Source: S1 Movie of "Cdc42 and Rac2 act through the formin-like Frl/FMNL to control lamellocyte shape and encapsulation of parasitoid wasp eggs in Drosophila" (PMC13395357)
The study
Lamellocytes are large, flat blood cells that fly larvae make after parasitoid wasps lay eggs in them; they wrap the wasp egg in a capsule. The authors study the actin cytoskeleton, shape and mechanics of these cells with high-resolution imaging, atomic force microscopy and lamellocyte-targeted RNAi.

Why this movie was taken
It is part of the basic description of isolated lamellocytes, before any knockdown or drug. Blood cells were bled from wasp-infested third-instar larvae, plated on glass and filmed live ex vivo by spinning-disk confocal microscopy. Tep4-Gal4 drives Lifeact-GFP, which marks F-actin (shown in grey; brightness also depends on how strongly each cell expresses the driver). Single panel. Green lines and text mark lamellocytes; a yellow arrow and text mark a plasmatocyte, the smaller macrophage-like blood cell. The labels are overlaid on the movie. The printed clock runs from 0 to 45 min over 91 frames, so about 30 s per frame if evenly spaced. No scale bar is seen in the frames supplied.

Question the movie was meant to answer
What shape do lamellocytes and plasmatocytes have on glass, and how do their shape, edges and position behave over time?

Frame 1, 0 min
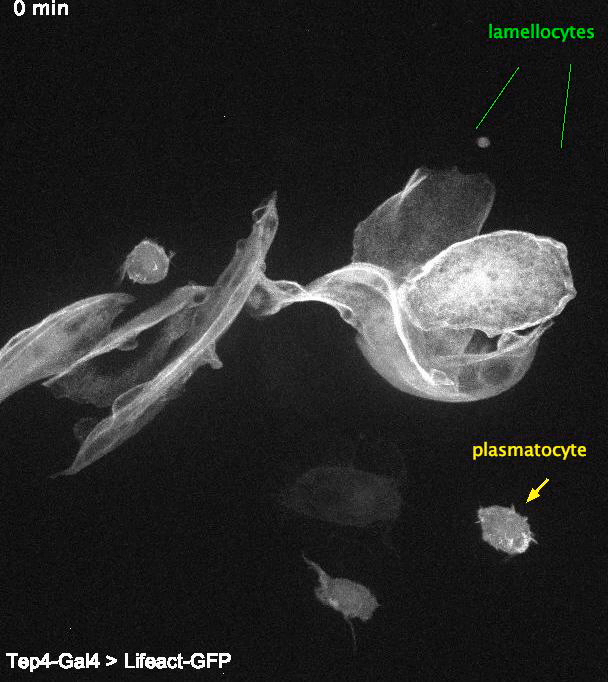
Lamellocytes are the capsule-building blood cells of a wasp-infested larva. Lymph gland progenitors and circulating or sessile hemocytes are known to produce them after parasitisation, and they flatten, adhere to one another and layer around the wasp egg until it is sealed in and melanised. That job calls for a broad, thin cell that can bend without tearing, and cortical actin probably supplies much of the mechanical support. Plasmatocytes are the phagocytes that circulate in the hemolymph; in earlier ex vivo work, third-instar hemocytes did not migrate but mostly spun in place (PMC3252279). Here both types sit on glass with no egg to wrap, so the movie tests how each one's shape, edges and position behave by default.

At the start, the lamellocytes are already spread and clustered, several times longer than the plasmatocytes. One lies flat as an oval sheet, with Lifeact-GFP concentrated in a continuous, slightly angular rim around a finely textured interior. Others overlap it, curl, or look like spindles with lengthwise streaks, probably sheets folded or seen partly edge-on; some bright lines may therefore be doubled membrane as well as actin bundles. A twisted strand from the oval cell's group touches or overlaps the nearer spindle. The plasmatocytes are compact and bear short spikes, probably filopodia, and one extends long processes. A faint large cell below the cluster is probably a weakly expressing lamellocyte. Motility cannot be judged yet.

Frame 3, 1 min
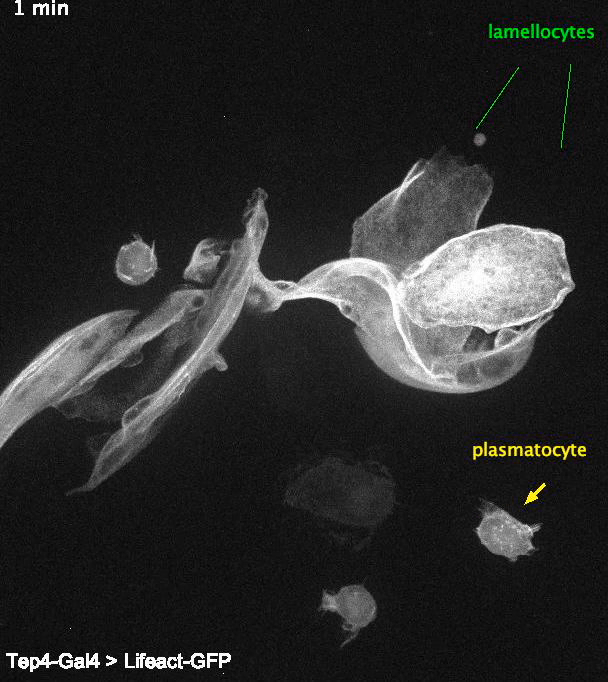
The plasmatocytes rebuild their edges within a minute, whereas the lamellocytes mostly keep their form. The plasmatocyte below the faint cell loses its long process, rounds up and is left with a short, blunt protrusion and a small tail. The labelled plasmatocyte pushes out a ragged, spiky veil on one side. This speed fits rapid actin assembly and disassembly in filopodia and small lamellipodia, although neither cell has clearly travelled.

The spindle-like lamellocytes swing together, as if pivoting near the twisted strand, while largely keeping their outlines and lengthwise actin streaks. That looks more like loosely attached, fairly stiff cells carried by fluid than crawling. Lamellocyte edges are not wholly inert: the sheet behind the oval cell advances a jagged fringe at its free end, probably local actin-driven spreading, though a curled flap settling flat could look similar. A small folded structure now sits beside the spindles; its abrupt appearance suggests it has tipped or drifted into the focal plane, and it may be only one end of a larger lamellocyte.

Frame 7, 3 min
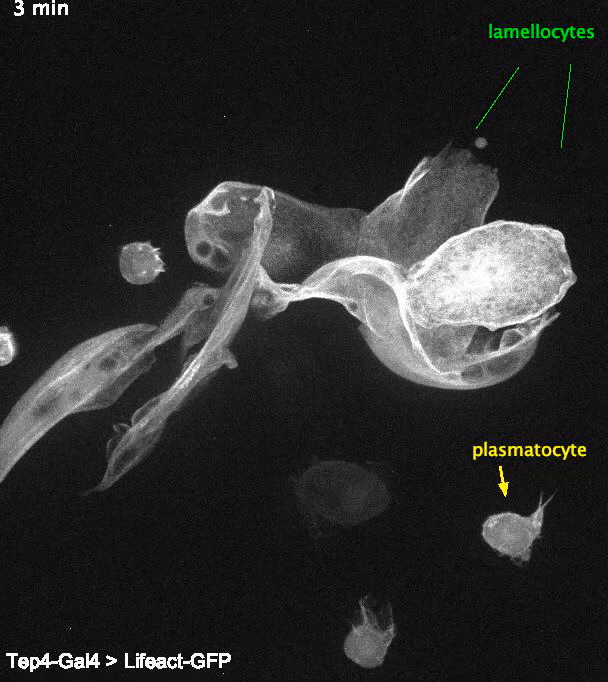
A lamellocyte that had been seen edge-on has tipped flat, exposing a broad, smooth-rimmed sheet that spans the gap between the spindles and the fringed sheet. For about a minute and a half it showed only a folded end and a thin line running behind the spindle, then it opened within one frame interval. That is probably too abrupt for actin-driven spreading, and suggests passive settling or unfolding of a thin, resilient sheet. The faint veil between the spindles disappears, probably folding or retracting, while the spindles themselves keep their streaked form. A rounded cell also enters beyond the outer spindle and slides past by roughly half a plasmatocyte diameter in 30 s, probably an unattached cell carried by fluid.

The plasmatocytes remain the active remodellers. The lowest one has now shifted by roughly its own diameter away from the lamellocytes, with long spikes on the side it left, plausibly retraction fibres, though fluid drag could contribute. The labelled one converts its veil into a forked process but barely moves, and the one by the spindles gathers short spikes on its lamellocyte-facing side.

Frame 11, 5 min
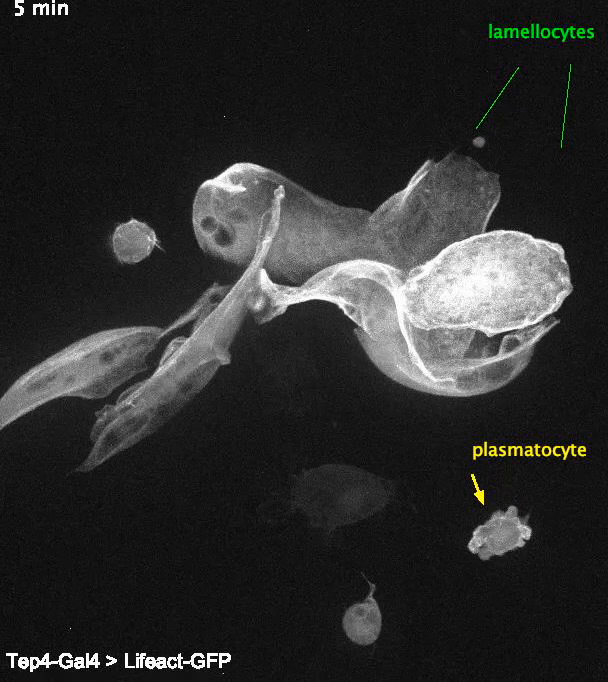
The labelled plasmatocyte switches from spiky, polymerisation-driven protrusions to blebbing. Its forked process collapses into an actin-rich knot, then smooth round lobes swell around the cell within about a minute, and several have bright rims by the end. That fits a contractile cortex forcing membrane outward, with actin reassembling beneath it; stress or early death on glass could look similar. The lowest plasmatocyte draws its spikes into one thin tail, rounds up and shifts back about half a diameter toward the lamellocytes, so its earlier displacement was not sustained migration and the spikes may be elastic tethers. The plasmatocyte by the spindles hops about half a diameter within 30 s, away from the outer spindle, and reduces its spikes to a small tuft.

Lamellocytes change mainly by unfolding. The spindle nearest the twisted strand gradually widens into a sheet along its lower half, its bright streaks fading, which supports reading it as a rolled or tilted sheet. The recently opened cell's end becomes rounder, while the oval cell and the cup beneath it barely change.

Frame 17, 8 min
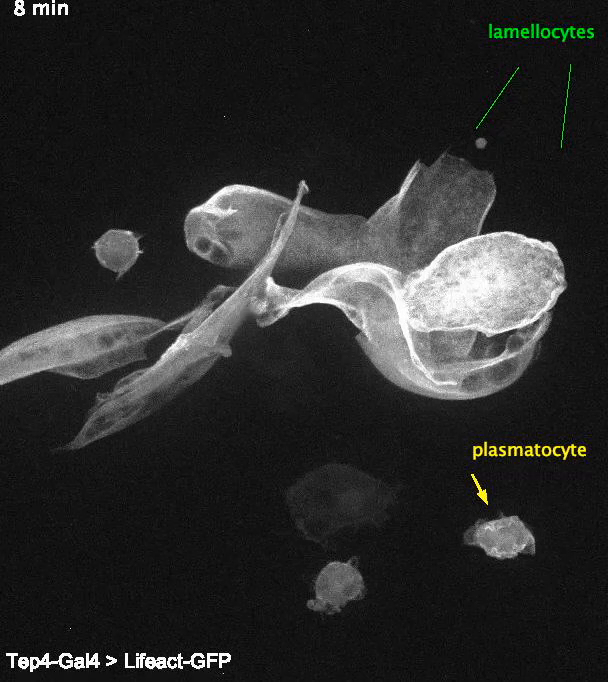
The labelled plasmatocyte recovers from blebbing. Its lobes are gone within about a minute, leaving a round, short-spiked cell that then spreads thin veils from opposite sides. This reversal argues against early death and suggests a switch from contractile, pressure-driven protrusion back to actin-polymerisation-driven spreading. The lowest plasmatocyte moves nearly one diameter toward the faint cell, mostly in the first minute. Its path runs obliquely to its earlier tail, so recoil of that tail alone is a weak explanation. It grows a new tail from its flank, which swings, curls and collapses into a basal knob. The faint cell meanwhile extends a process toward it, opens this into a rimmed loop by about 6–7 min and draws it back, so this probable lamellocyte can remodel its edge actively. The plasmatocyte by the spindles replaces its tuft with filopodia-like spikes around its perimeter.

The clustered lamellocytes mostly rock and refold. Both spindles rotate the same way, and a bright ridge persists along one, either bundled actin or a new crease. The opened cell's end rises and dips, so its rounding was not steady spreading. The cup's free flap settles beside the oval cell, whose actin-rich rim barely changes.

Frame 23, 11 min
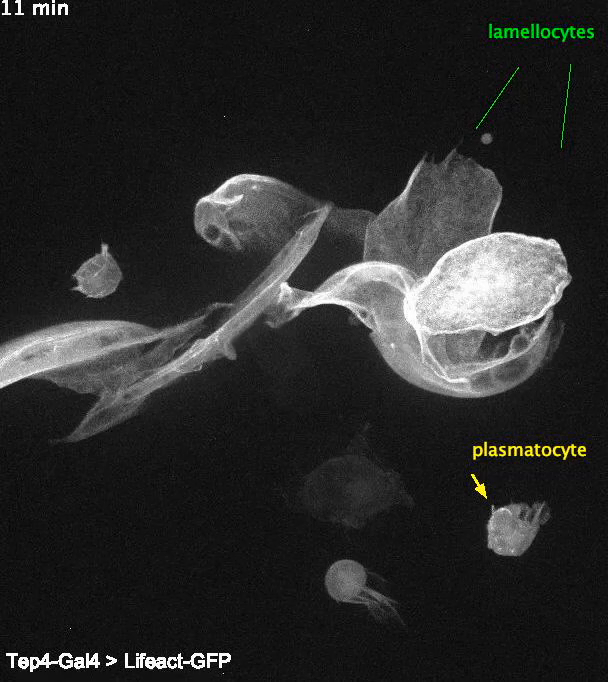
The lamellocytes keep behaving as flexible sheets that roll and unroll. The spindle nearest the strand tilts, its upper tip swinging down toward the fringed sheet while its lower tip stays nearly fixed. A thin veil spans the two spindles again from about 9 min. Late in the interval the nearer spindle's lower half narrows and regains lengthwise streaks as its upper half opens. This reversal means the earlier widening was not lasting spreading. The oval cell's rim holds steady. The faint cell grows a pointed process toward the cluster, either active protrusion or a lifted corner.

The lowest plasmatocyte polarises: it loses its knobs, sends out a few spikes, then becomes a smooth sphere trailing a brush of parallel fibres about a diameter long. Its body hardly moves, so simple retraction fibres cannot fully explain them; extending filopodia combed by flow are possible. The labelled plasmatocyte replaces its veils with finger-like processes on one side. The one by the spindles sheds most spikes and drifts about two-thirds of a diameter, then builds a stalk-like tuft.

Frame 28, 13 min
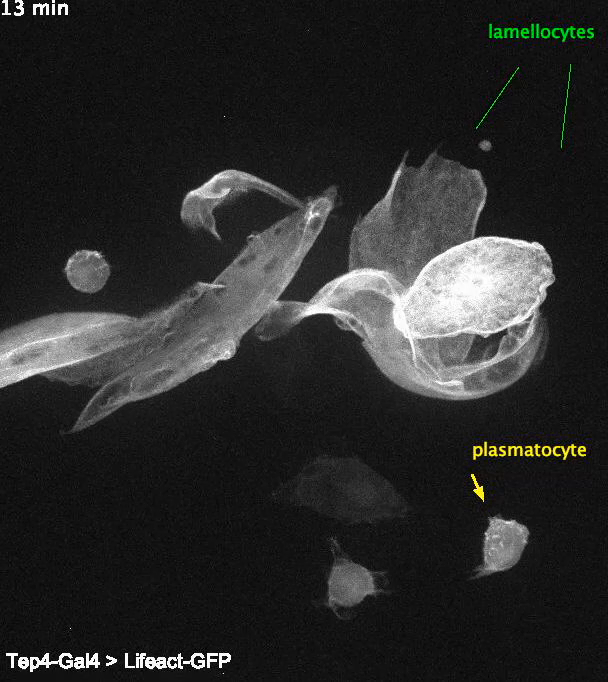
Two neighbouring lamellocytes change shape in opposite directions, showing that these cells work as thin sheets that can swing between broad and edge-on states. After about a minute and a half with little change, the spindle nearest the strand opens into a broad leaf within roughly a minute, losing most of its central streak, so that streak was mostly a fold or an edge-on view rather than a stable actin cable. Over the same minute, the cell behind it collapses to a thin arc with a hooked end, and its link to the fringed sheet disappears from view. Such coincident timing suggests mechanical coupling or shared fluid movement, although contraction cannot be excluded. The oval cell keeps its rim. The faint cell loses its pointed process early and ends lens-shaped.

Plasmatocytes keep repolarising without travelling far. The lowest gathers its brush into one tail, withdraws it, then extends spikes in several directions. The labelled one swaps its fingers for a tail on the opposite side, and the one by the spindles loses its tuft and rounds up.

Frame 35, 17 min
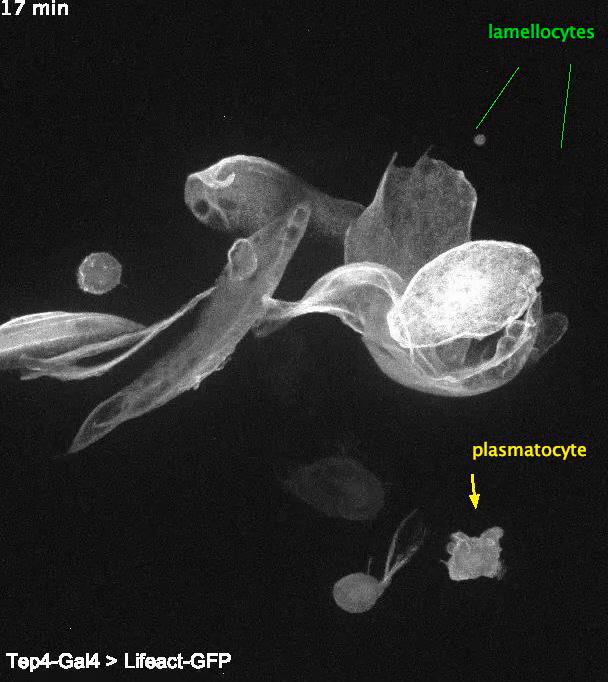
The lamellocyte that had collapsed to a hooked arc reopens, so its collapse was a reversible edge-on or rolled state, not lasting contraction. Its link to the fringed sheet returns faintly first, then a broad sheet appears within about a minute, and its end becomes rounder. Meanwhile the spindle nearest the strand narrows again and a rounded, actin-rimmed lobe grows on its upper margin over about two minutes, either a curling edge or a bleb-like protrusion. The veil between the spindles first narrows, then abruptly becomes two thin cords, probably folded edges seen side-on. The cup extends or unfolds a thin lobe, while the oval cell keeps its rim.

The lowest plasmatocyte again becomes a smooth sphere with a one-sided brush, which lengthens and swings although the body barely moves; extending filopodia steered by flow remain plausible. The labelled one loses its tail, shifts somewhat over half a diameter toward it and turns squarish, with blunt corner lobes. The one by the spindles only flickers short spikes.

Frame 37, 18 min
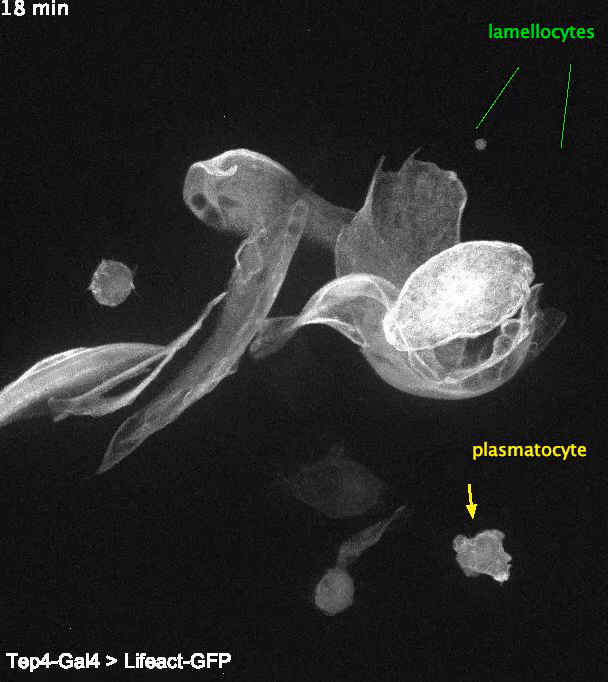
The two spindle-like lamellocytes swing as a unit. Their outer ends sweep downward while the cords between them stay intact, so the cords are probably folded membrane holding them together, and fluid carrying the linked pair explains this better than crawling. The spindle nearest the strand keeps its narrow form, but the rounded lobe on its margin narrows and becomes angular. This fits a curled or creased edge better than a pressurised bleb, although a retracting bleb remains possible. The reopened cell and the oval cell hold their shapes.

The lowest plasmatocyte gathers its brush into one narrow, then ribbon-like, twisted tail while its body moves about half a diameter away from the tail; the tip shifts less. The ribbon suggests that thin membrane joined some of the fibres, and the lagging tip suggests a tether. The labelled plasmatocyte trades its square form for a ragged edge with unequal lobes, and the one by the spindles regrows short spikes as it shifts about a third of a diameter toward them, possibly partly with the same flow.

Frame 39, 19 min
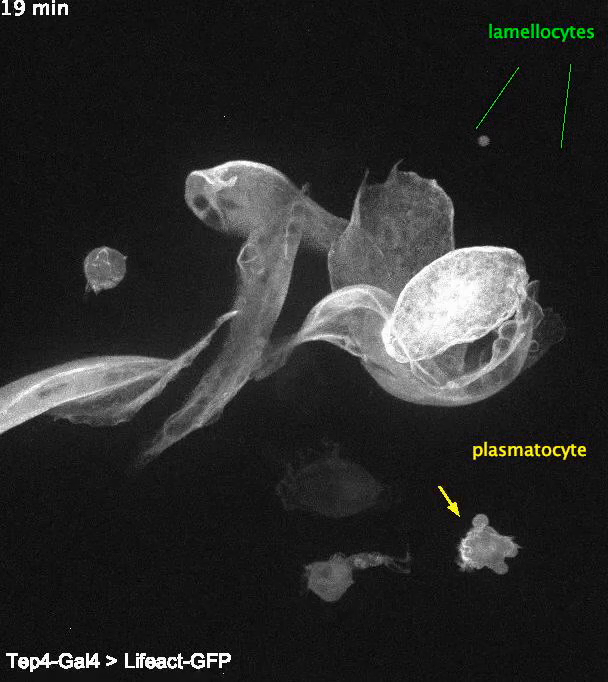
The labelled plasmatocyte now uses two kinds of protrusion at once. A smooth round bleb swells on a short neck within about 30 s and persists, followed by smaller lobes elsewhere, while another side builds a ragged, Lifeact-rich edge. Local differences in cortical attachment or contractility probably allow pressure-driven blebs beside actin-driven ruffles, so the cell need not switch wholly between modes; migrating cells in embryos are known to form blebs and lamellipodia together (PMC3989058). The plasmatocyte by the spindles regroups its spikes on one side and develops bright surface lines, perhaps ruffles or cortical folds.

The lowest plasmatocyte's tail swings sideways, becomes beaded and frays into strands while its body extends spikes on the far side. Its tip moves over a body diameter, so my earlier tether reading no longer fits this tail; fluid probably steers it.

Among the lamellocytes, a veil reappears between the two cords, which supports reading them as edges or creases of one sheet. The spindle nearest the strand bends as its lower tip swings toward the cluster, and the faint cell gains short, irregular projections. The oval cell keeps its rim.

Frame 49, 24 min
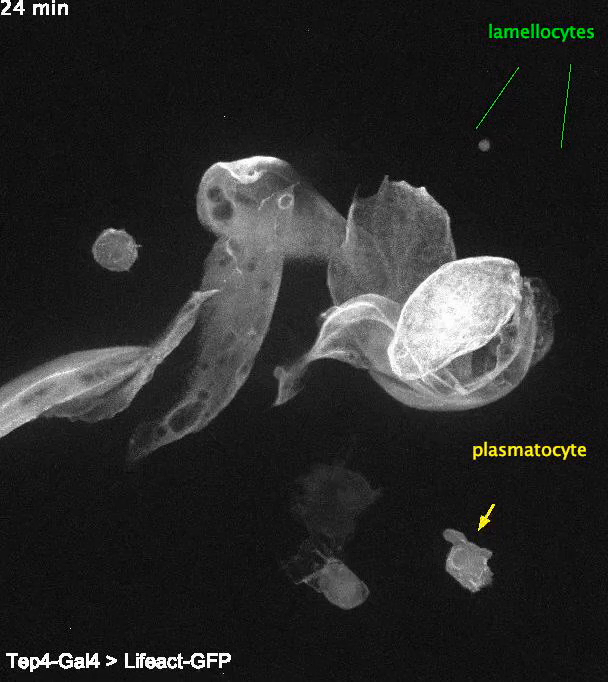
The spindle nearest the strand opens back into a broad band, mostly in the first minute, and stays open for the remaining minutes, exposing many round areas that exclude Lifeact, probably vacuoles or other organelles in a thin cell body. The largest, near its lower end, stands out by about 21 min as an oval with a Lifeact-rich rim and persists, as a membrane-bound compartment lined by actin would. Where the band overlaps the reopened cell, a small Lifeact-rich ring sharpens over about two minutes, perhaps actin around a vesicle or a curled tip. The twisted strand swings clear of this spindle early and then keeps a free, blunt end, so it only overlapped or weakly touched the spindle. The oval cell keeps its rim.

The lowest plasmatocyte reverses polarity. It retracts its tail by about 21 min, then grows branched, looping fibres on another side while its body becomes a smooth oval. The nearby faint cell turns from lens-shaped to ragged and now meets those fibres, in contact or just overlapping. The labelled plasmatocyte reabsorbs its blebs, rounds up, then forms new lobes on changing sides, moving only about half a diameter. The plasmatocyte by the spindles breaks its surface lines into short, shifting streaks, consistent with continuing cortical actin turnover.

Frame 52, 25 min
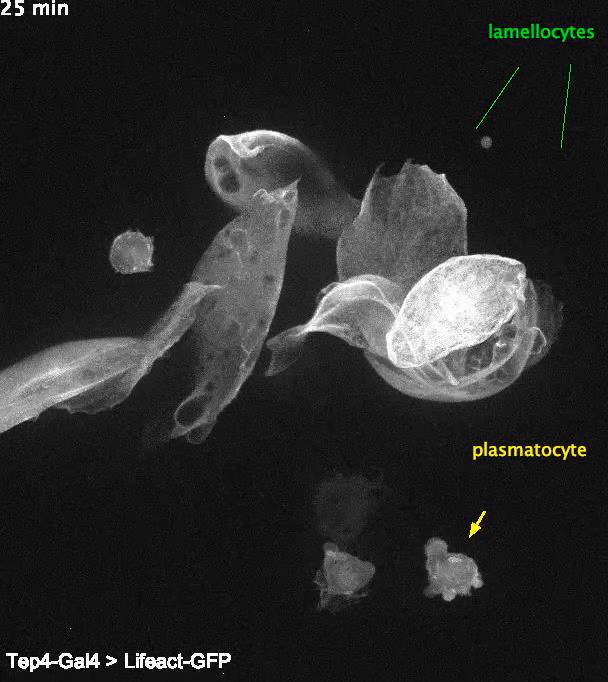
The spindle nearest the strand and the reopened lamellocyte part over much of their overlap, so here they behave as separate sheets sliding or tilting past each other. Mostly in the last 30 s, the reopened cell's crest rises and its middle dims, probably leaving the focal plane, which exposes the spindle's pointed upper corner. The small Lifeact-rich ring stays with that corner and so belongs to the spindle, as a curled tip or actin around a vacuole. The spindle's tapered lower point fades and the end becomes blunt, probably because it folds or lifts, leaving the Lifeact-rimmed oval close to the end but otherwise unchanged. The twisted strand's hooked end flares into a thin flap, suggesting that it too is a twisted sheet. The oval cell keeps its rim.

The lowest plasmatocyte draws in its looping fibres, mostly within 30 s, becoming angular with short knobs while its body barely moves. The labelled one briefly extends a point, then surrounds itself with bleb-like lobes. The one by the spindles flattens and gathers spikes on their side; its small shift toward them is partly shared drift.

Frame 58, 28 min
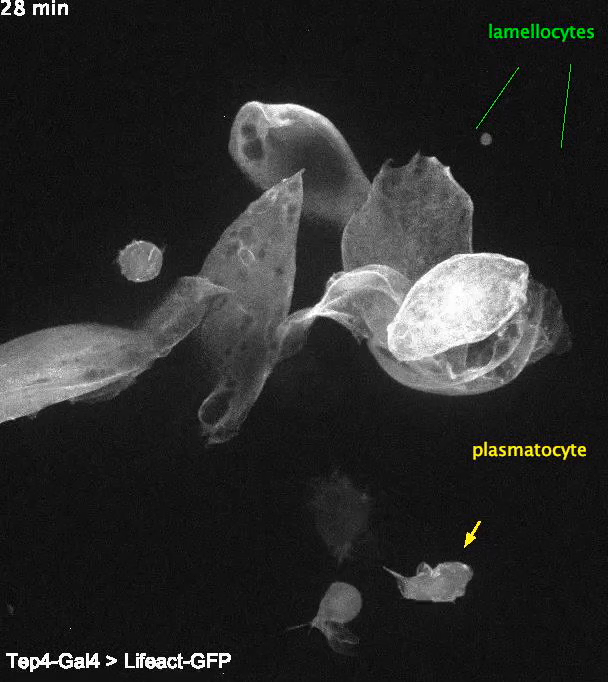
The labelled plasmatocyte leaves its blebbing mode and polarises. Its lobes change sides until about 27 min, then within about 30 s it elongates toward the lowest plasmatocyte, replacing most lobes with a ragged front that narrows to one long spike. Actin polymerisation has probably regained control from pressure-driven swelling. The lowest plasmatocyte gathers a tail, becomes a smooth sphere and shifts over half a diameter away from the faint cell, its tail then splaying into a spike and a looped veil. The faint cell tapers toward it as they separate, so a brief adhesion may have pulled it out.

The lamellocytes keep unfolding. The spindle nearest the strand smooths its ruffled upper corner into a straight edge, which favours a curled tip for the earlier ring there. A new Lifeact-rich loop forms mid-cell, either cortical actin or a small crease. The reopened cell lifts and shows more of its sheet, mostly in the last minute, while the outer spindle loses its bright streak. The strand's flap meets or overlaps the nearer spindle again. The oval cell keeps its rim while its blunt, notched end sharpens into a corner, so it too changes shape slowly.

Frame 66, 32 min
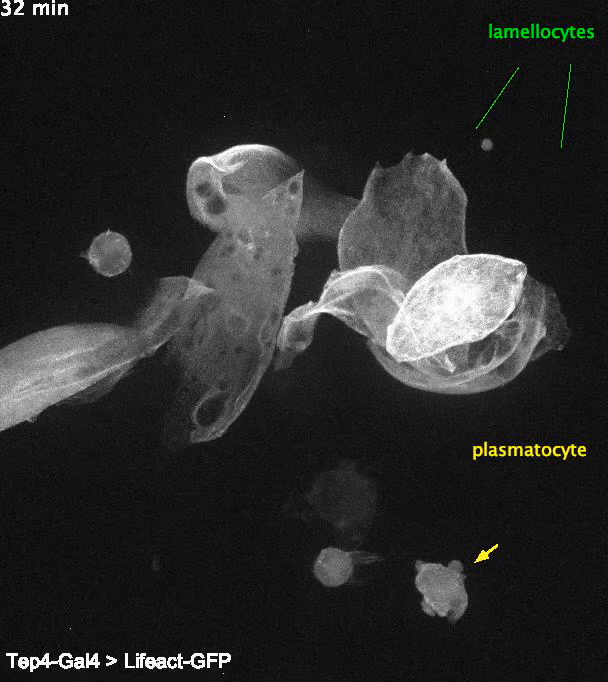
The reopened lamellocyte swings as a flexible sheet: its end drops over the spindle nearest the strand, mostly in the last minute, carrying its crease and two Lifeact-poor round areas almost unchanged while the stretch toward the fringed sheet stays dim and blurred, probably tilted out of focus. This suggests passive bending rather than active reshaping. The spindle itself broadens lower down. Its mid-cell loop turns angular and vanishes by 30 min. The rimmed oval near its lower end fades with the surrounding sheet around 30 min and returns at the same place and size, so that end probably left the focal plane briefly while the structure persisted. The strand again ends freely, and the oval cell keeps its rim.

The labelled plasmatocyte's polarised state was brief: its long spike is gone by about 29 min, it passes through a pointed form, and around 31–32 min blebs ring it. The lowest one sweeps its looped veil round into a long curved fibre that reaches or nearly reaches the labelled cell around 29 min, withdraws it, then shifts nearly a diameter toward the faint cell and grows a brush on another side; the faint cell loses its taper and becomes rounder and ragged. The one by the spindles extends and withdraws a spike, shifting under a diameter in its direction, perhaps partly with flow.

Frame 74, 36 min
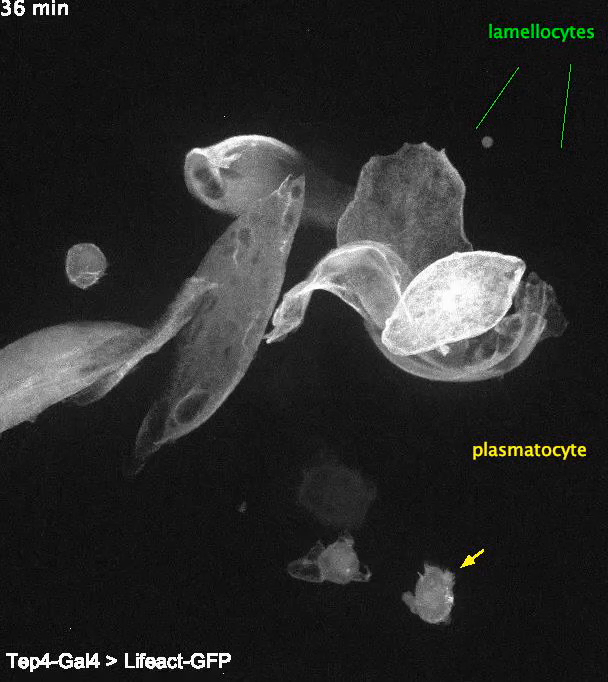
The lowest plasmatocyte sends a process to its labelled neighbour, then changes direction. Its brush lengthens into a wavy strand that reaches or overlaps the neighbour around 34–35 min. As the strand shortens to a short loop by 36 min, the two bodies come closer by nearly half a diameter, from about 2.3 to 1.9 diameters between centres, then begin to part. A brief adhesion may have pulled them together weakly, although flow or each cell's own remodelling could do the same. A looped veil then spreads from the lowest cell's opposite side. The labelled cell loses its blebs by about 34 min, shows scattered Lifeact-rich spots, then rebuilds a ragged edge with a few blunt lobes. The one by the spindles smooths its outline as it drifts away from them.

The spindle nearest the strand narrows while its blunt lower end opens into a tapered tip. The Lifeact-rimmed oval stays in place just behind that tip, which favours a lasting compartment such as an actin-lined vacuole over a fold. Small Lifeact-rich rings elsewhere on this cell give way to wavy lines within a minute or two, probably creases or remodelling cortical actin. The strand's end narrows to a point and the reopened cell curls, while the oval cell keeps its rim.

